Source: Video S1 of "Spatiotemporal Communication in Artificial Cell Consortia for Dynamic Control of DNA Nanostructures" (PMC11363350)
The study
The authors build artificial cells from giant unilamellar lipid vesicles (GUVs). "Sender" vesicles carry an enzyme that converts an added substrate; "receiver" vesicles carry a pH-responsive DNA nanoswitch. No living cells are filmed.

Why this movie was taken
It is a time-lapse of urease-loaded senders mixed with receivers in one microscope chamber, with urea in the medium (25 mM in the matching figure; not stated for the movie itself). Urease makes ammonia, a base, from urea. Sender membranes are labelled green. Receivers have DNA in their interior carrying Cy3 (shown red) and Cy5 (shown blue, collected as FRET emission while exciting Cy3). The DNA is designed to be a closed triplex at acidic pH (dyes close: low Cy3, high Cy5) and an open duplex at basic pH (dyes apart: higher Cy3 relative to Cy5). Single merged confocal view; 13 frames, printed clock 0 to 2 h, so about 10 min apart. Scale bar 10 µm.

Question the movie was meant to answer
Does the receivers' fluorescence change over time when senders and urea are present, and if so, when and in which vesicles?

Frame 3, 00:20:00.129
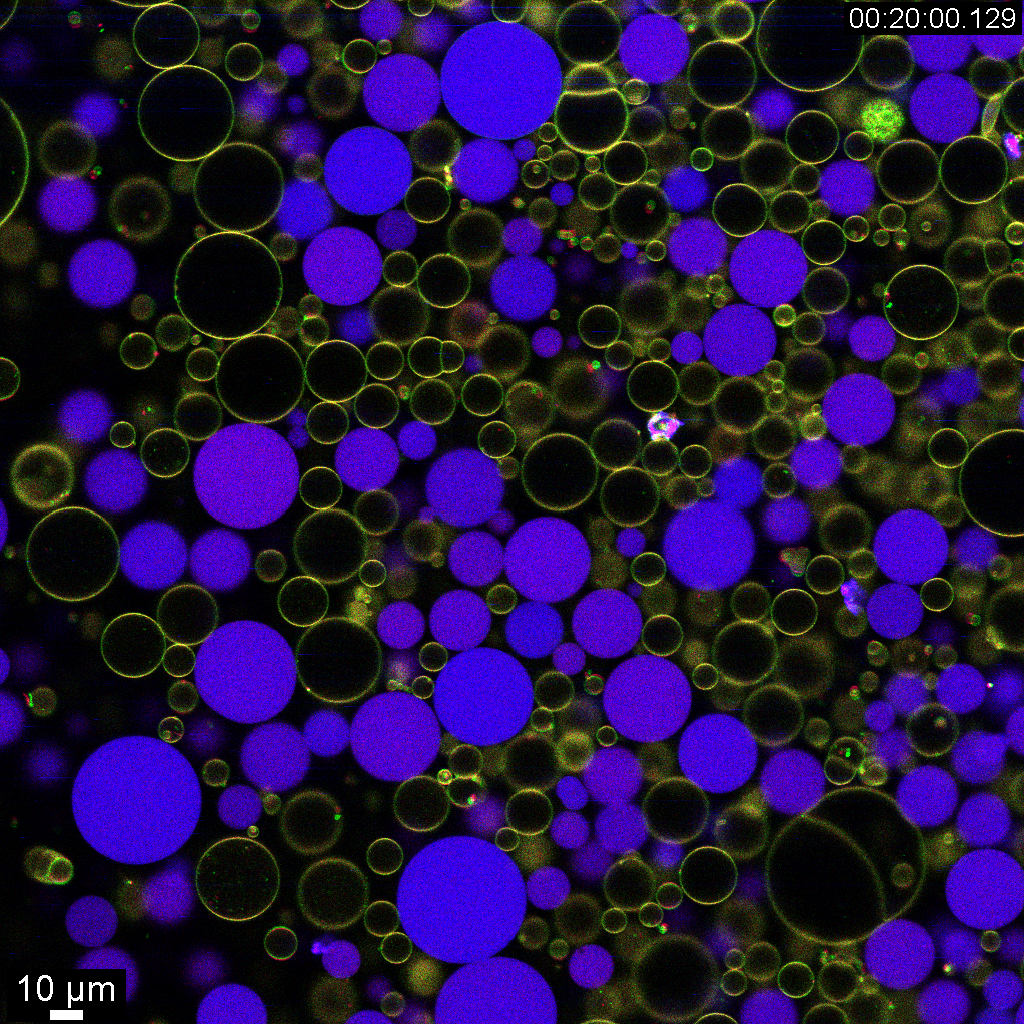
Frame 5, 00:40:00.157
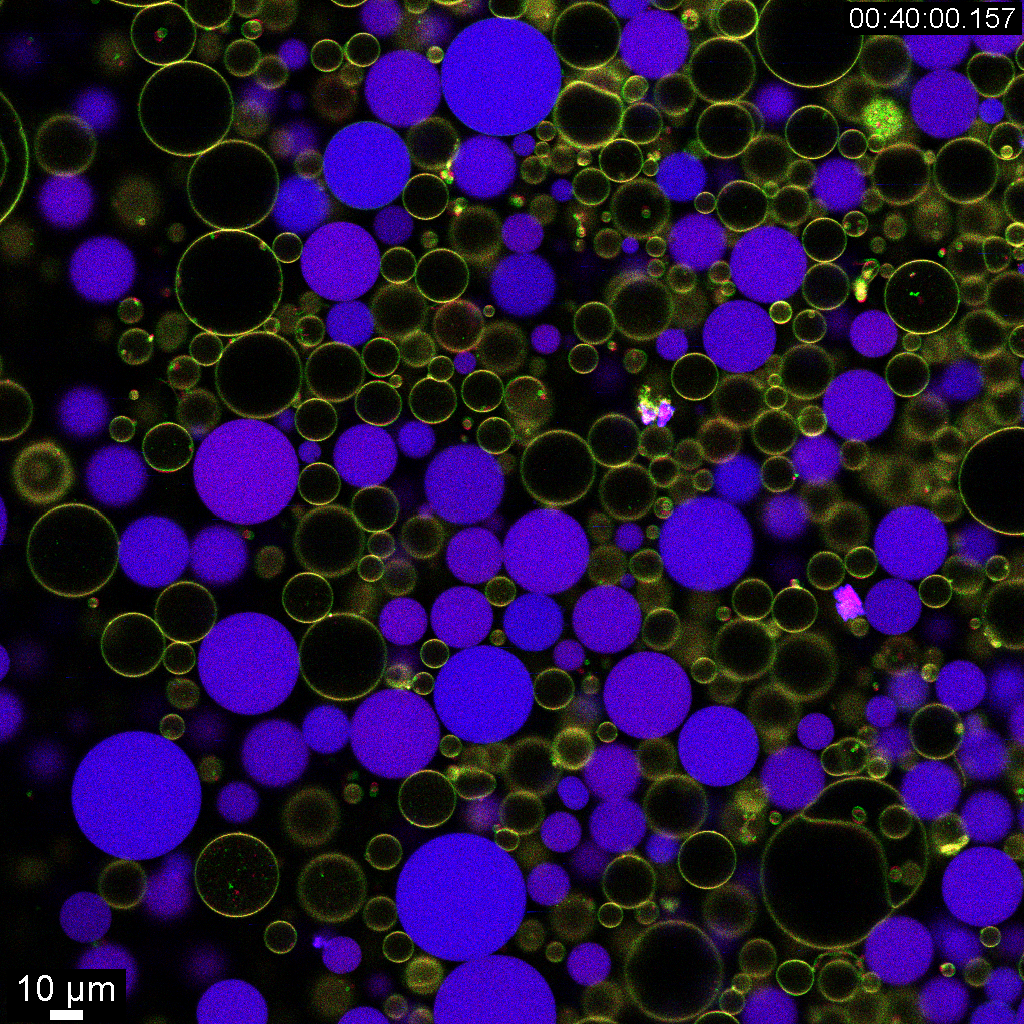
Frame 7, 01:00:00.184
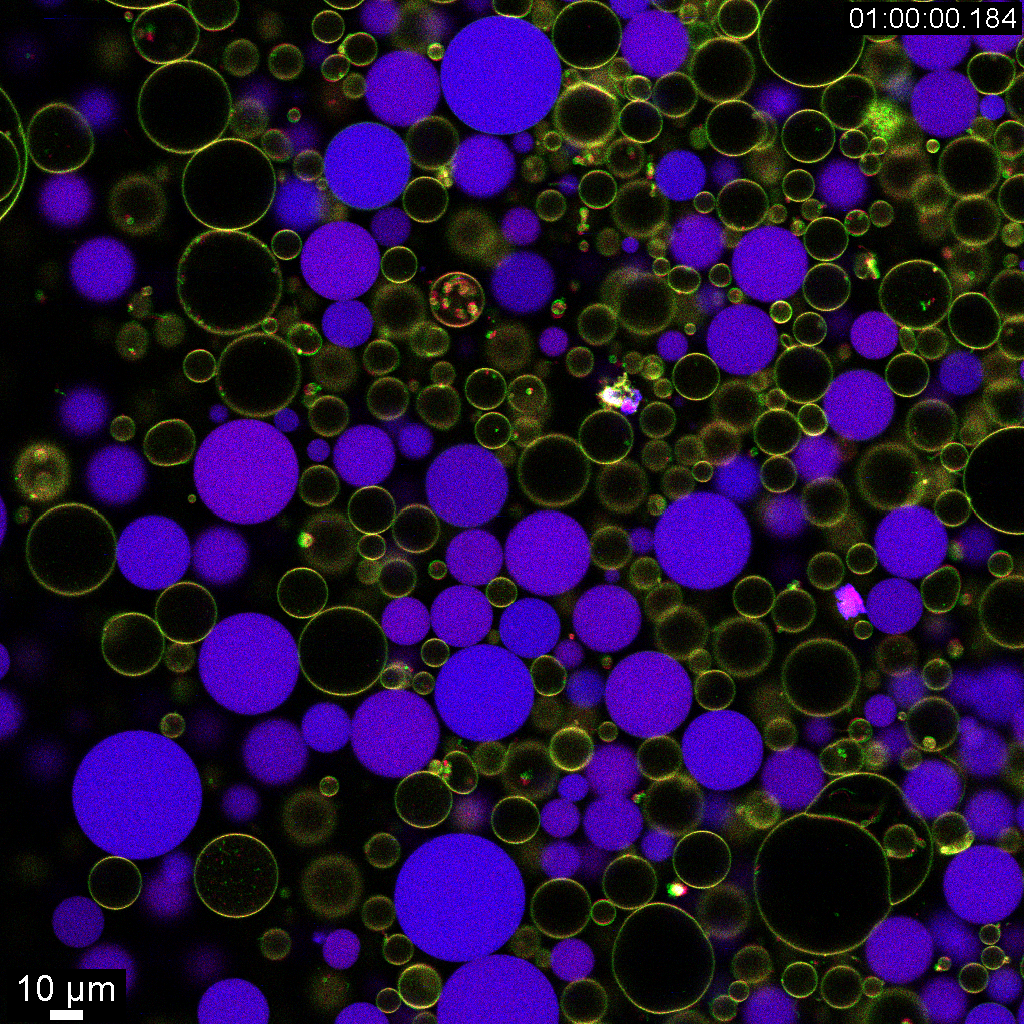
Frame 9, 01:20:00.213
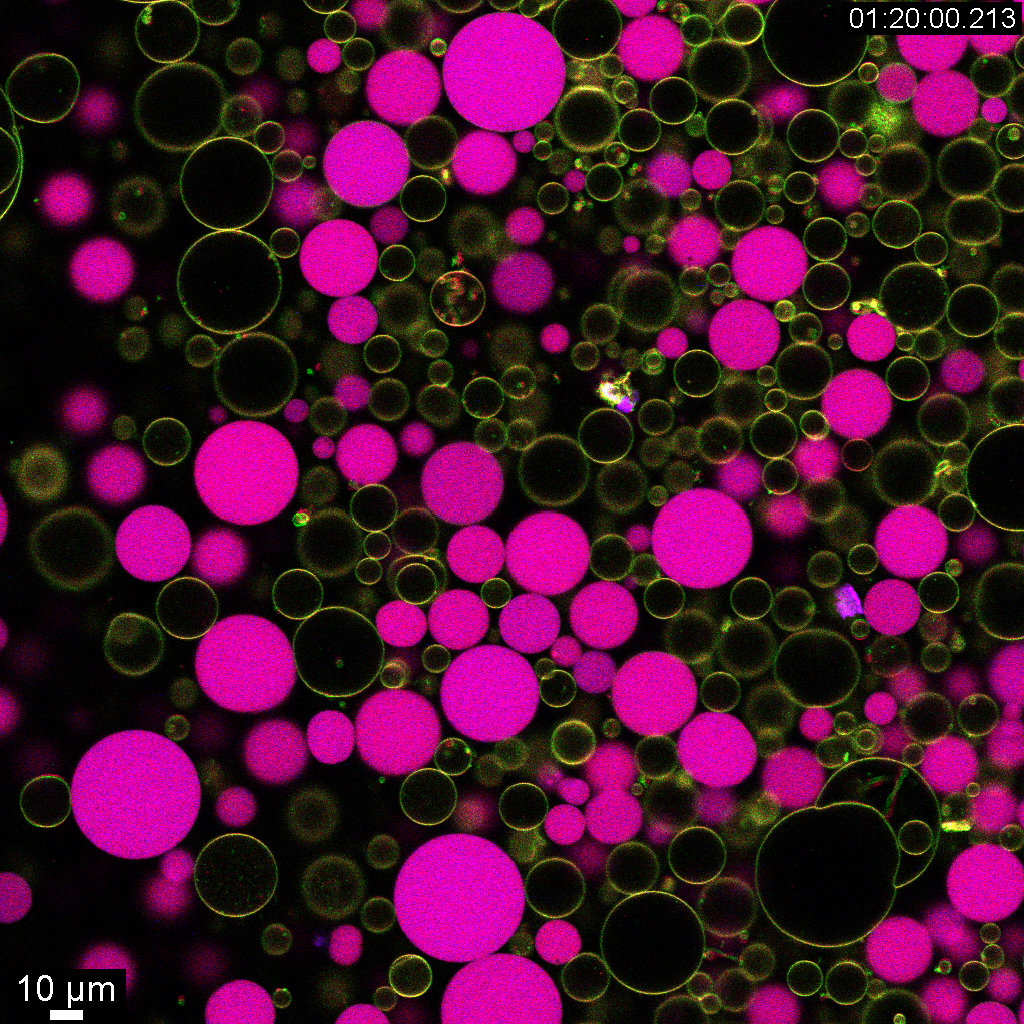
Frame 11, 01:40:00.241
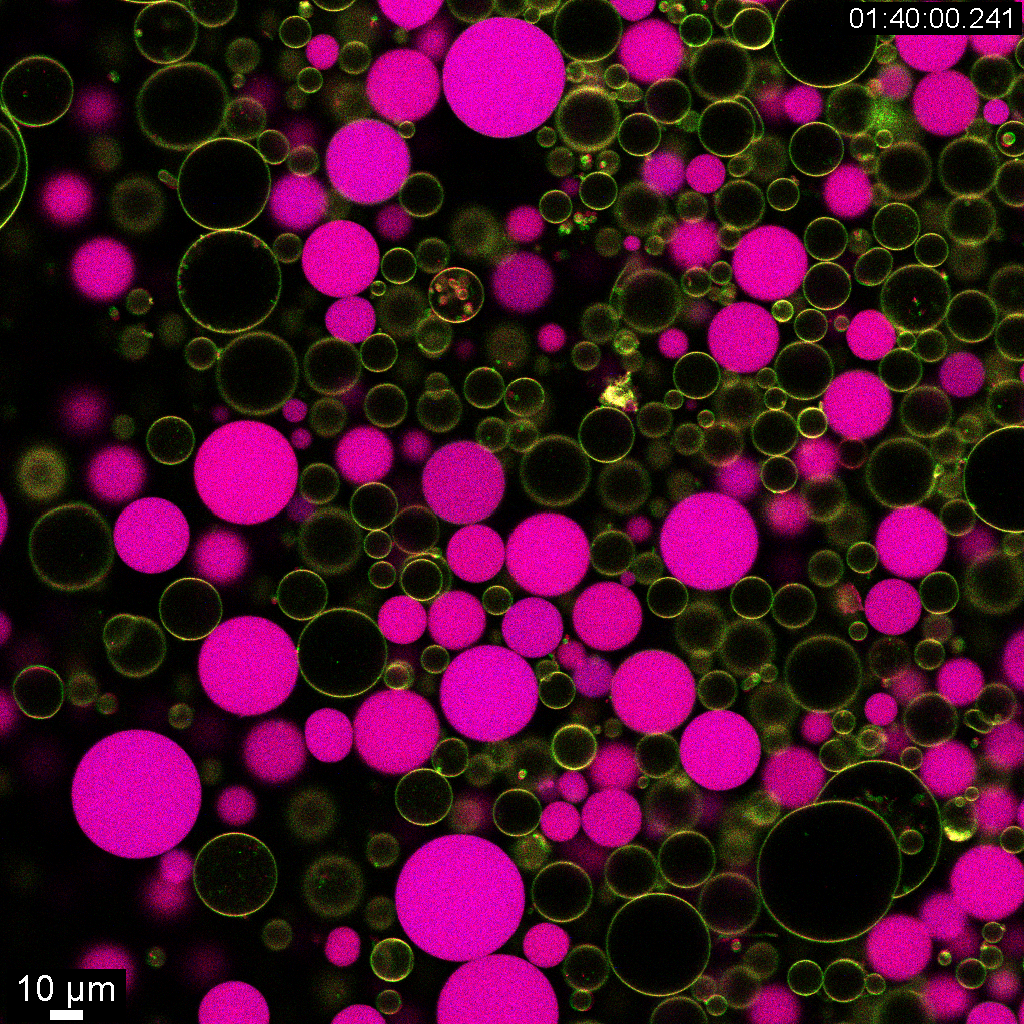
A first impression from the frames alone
Regional phase lag in nanoswitch opening at 1:10 that is nearly erased by 1:20. At 1:10 the receivers are caught mid-transition. Those among dense senders are more Cy3-rich, while the largest left-hand receiver and small ones at the left edge remain FRET-rich; by 1:20 they nearly match. Ammonia should diffuse across this field in minutes or less, so a lasting regional lag is not expected from free diffusion alone. Inference: buffering slows the effective spread of base, and faster urease activity as pH rises could turn it into a moving front. One frame cannot distinguish a front from local clocks running at different rates. Starting dye balance also biases apparent colour.

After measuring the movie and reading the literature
Receivers in the sender-crowded region switch earlier
In one dish of artificial cells, receivers in the sender-crowded part of the view are further through their colour switch at 70 minutes than those in the sparse part; the difference forms a smooth gradient, visible even across 11 of the 12 largest receivers, and is gone ten minutes later, but whether the nearby senders cause it is untested.

Untested first: nothing here moves the senders, looks beyond the field or samples faster than ten minutes, so the cause of the pattern is open.

The movie asks when DNA receivers open as urease senders make ammonia. They do so within one 20-minute window: mean switched fraction 0.02 at 1:00, 0.46 at 1:10, 1.00 at 1:20. The first reader saw that at 1:10 the field is uneven. That is correct. In 58 receivers, each rescaled to its own start and plateau, those in the densest-sender quartile are 60% switched and those in the sparsest 25%. Sender density predicts the fraction with rho 0.91, and none of 1,000 displaced sender maps did as well. Radius, starting colour and dye level explain almost nothing. Ten minutes later the two quartiles are level at 98-100%.

Large receivers give an independent check. In 11 of the 12 largest, red rises toward the sender-rich corner at 1:10, 10 of them beyond two standard errors; at most 3 of 12 pass in any other frame, and 2 of 12 in Cy5. The weighted slope matches that predicted from comparing different receivers. Smaller receivers do not show it: of 28 medium-to-large ones 19 are positive and three tilt significantly the other way. A continuous pH field explains the large ones; separate vesicle clocks do not.

The lag lies between zero and ten minutes; a logistic reading gives 3-5 (inference). A diffusion estimate with imaged senders under an assumed 1.5 mm of liquid reproduces the order (rho 0.90) but only 1.5 minutes of spread. Plain diffusion is thus near but not shown sufficient; a front is neither needed nor excluded.

Local sender density as the cause is about even odds. Density and position are confounded, and density adds nothing significant beyond position (p 0.05-0.21). The other two movies show smaller smooth gradients that do not follow their visible senders, so gradients larger than the view probably exist.

The paper does not discuss this. Two of three receivers in its Fig S11 match receivers tracked here, and the plotted curves already differ at 70 minutes. Its spatial experiments concern millimetres and hours. The nearest study opened, PMC9007528, saw little effect of position in dilute urease vesicles. What remains new is a modest one: in one dense mixture, switching is only approximately synchronous, with a sub-millimetre order that a single large receiver can span.

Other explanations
1. Chamber-scale gradient or passing front (uneven settling, urea pipetted at one side), with the local sender map coinciding. FOR: S2 and S3 show smooth gradients unrelated to visible senders; quadratic position fits as well as density and density adds nothing significant beyond it; the paper's acid front moves 3-5 mm/h (Fig 5E), i.e. 4-6 min across about 310 µm. AGAINST: the f8 peak lies over the sender-rich patch, and no source outside the field is seen. About 35%.
2. Autocatalytic urease front. FOR: published urease-particle fronts (PMC9814597). AGAINST: at their 0.015 mm/min it would need about 20 min to cross, longer than the <10 min limit. A faster one cannot be excluded with one frame. About 10%.
3. Receiver differences (size, loading, start pH). AGAINST: R2 0.01-0.05 and tilts within 11 of 12 largest receivers. Enclosed start pH was not measured. About 3%.
4. Optics, focus, scan time or membrane bleed. FOR: a weak fixed vertical tilt exists in both colours. AGAINST: self-normalised; the added tilt is red only, 1:10 only. About 2%.

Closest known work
Nearest, PMC9007528 (opened, passages): urease in droplet-transfer microvesicles, single-vesicle pH clocks. Same chemistry. It reports little evidence that clock time depends on vesicle position, a switch synchronized by ammonia, and no fronts, 'probably as a result of the low concentration of vesicles'. Differs: seven vesicles plotted, dilute. Left as new: a sub-field position effect in one dense sender-receiver layer, including tilts within large receivers.
PMC9814597 (opened, passages): urease particles drive basic fronts; growth depends on particle size and spatial distribution. Same principle, gels, no receivers.
PMC13637022 (opened, passages): model of collective pH in enzyme artificial cells; neglects bulk diffusion, notes fronts can occur for local acid/base production.
PMC11363350 (source, opened): mm-scale distance dependence.
PMC6658542 and PMC4755207 (abstracts only): protocell arrays in imposed gradients; urease polymerization fronts about 0.1 mm/min, a speed that would cross this field in about 3 min, so a front of that speed is not excluded.
PMC8518392 (pH fronts, hydrogel spheres) could not be read.

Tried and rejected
- Size, dye loading or start colour as cause: R2 at or below 0.05.
- Dense-region lead at 1:00: not detected. Lasting difference after 1:20: none.
- Density beyond position: not established (partial r 0.22-0.56, p 0.05-0.21).
- Intra-receiver tilt in all sizes: not shown (28 of 43; 19 of 28 with 3 significantly reversed); kept only for the 12 largest.
- Normalised Cy5 loss as readout: weak and noisy (rho 0.55).
- Transfer of the density rule to S2 and S3: failed.
- First density regression returned no output; rerun as a check.

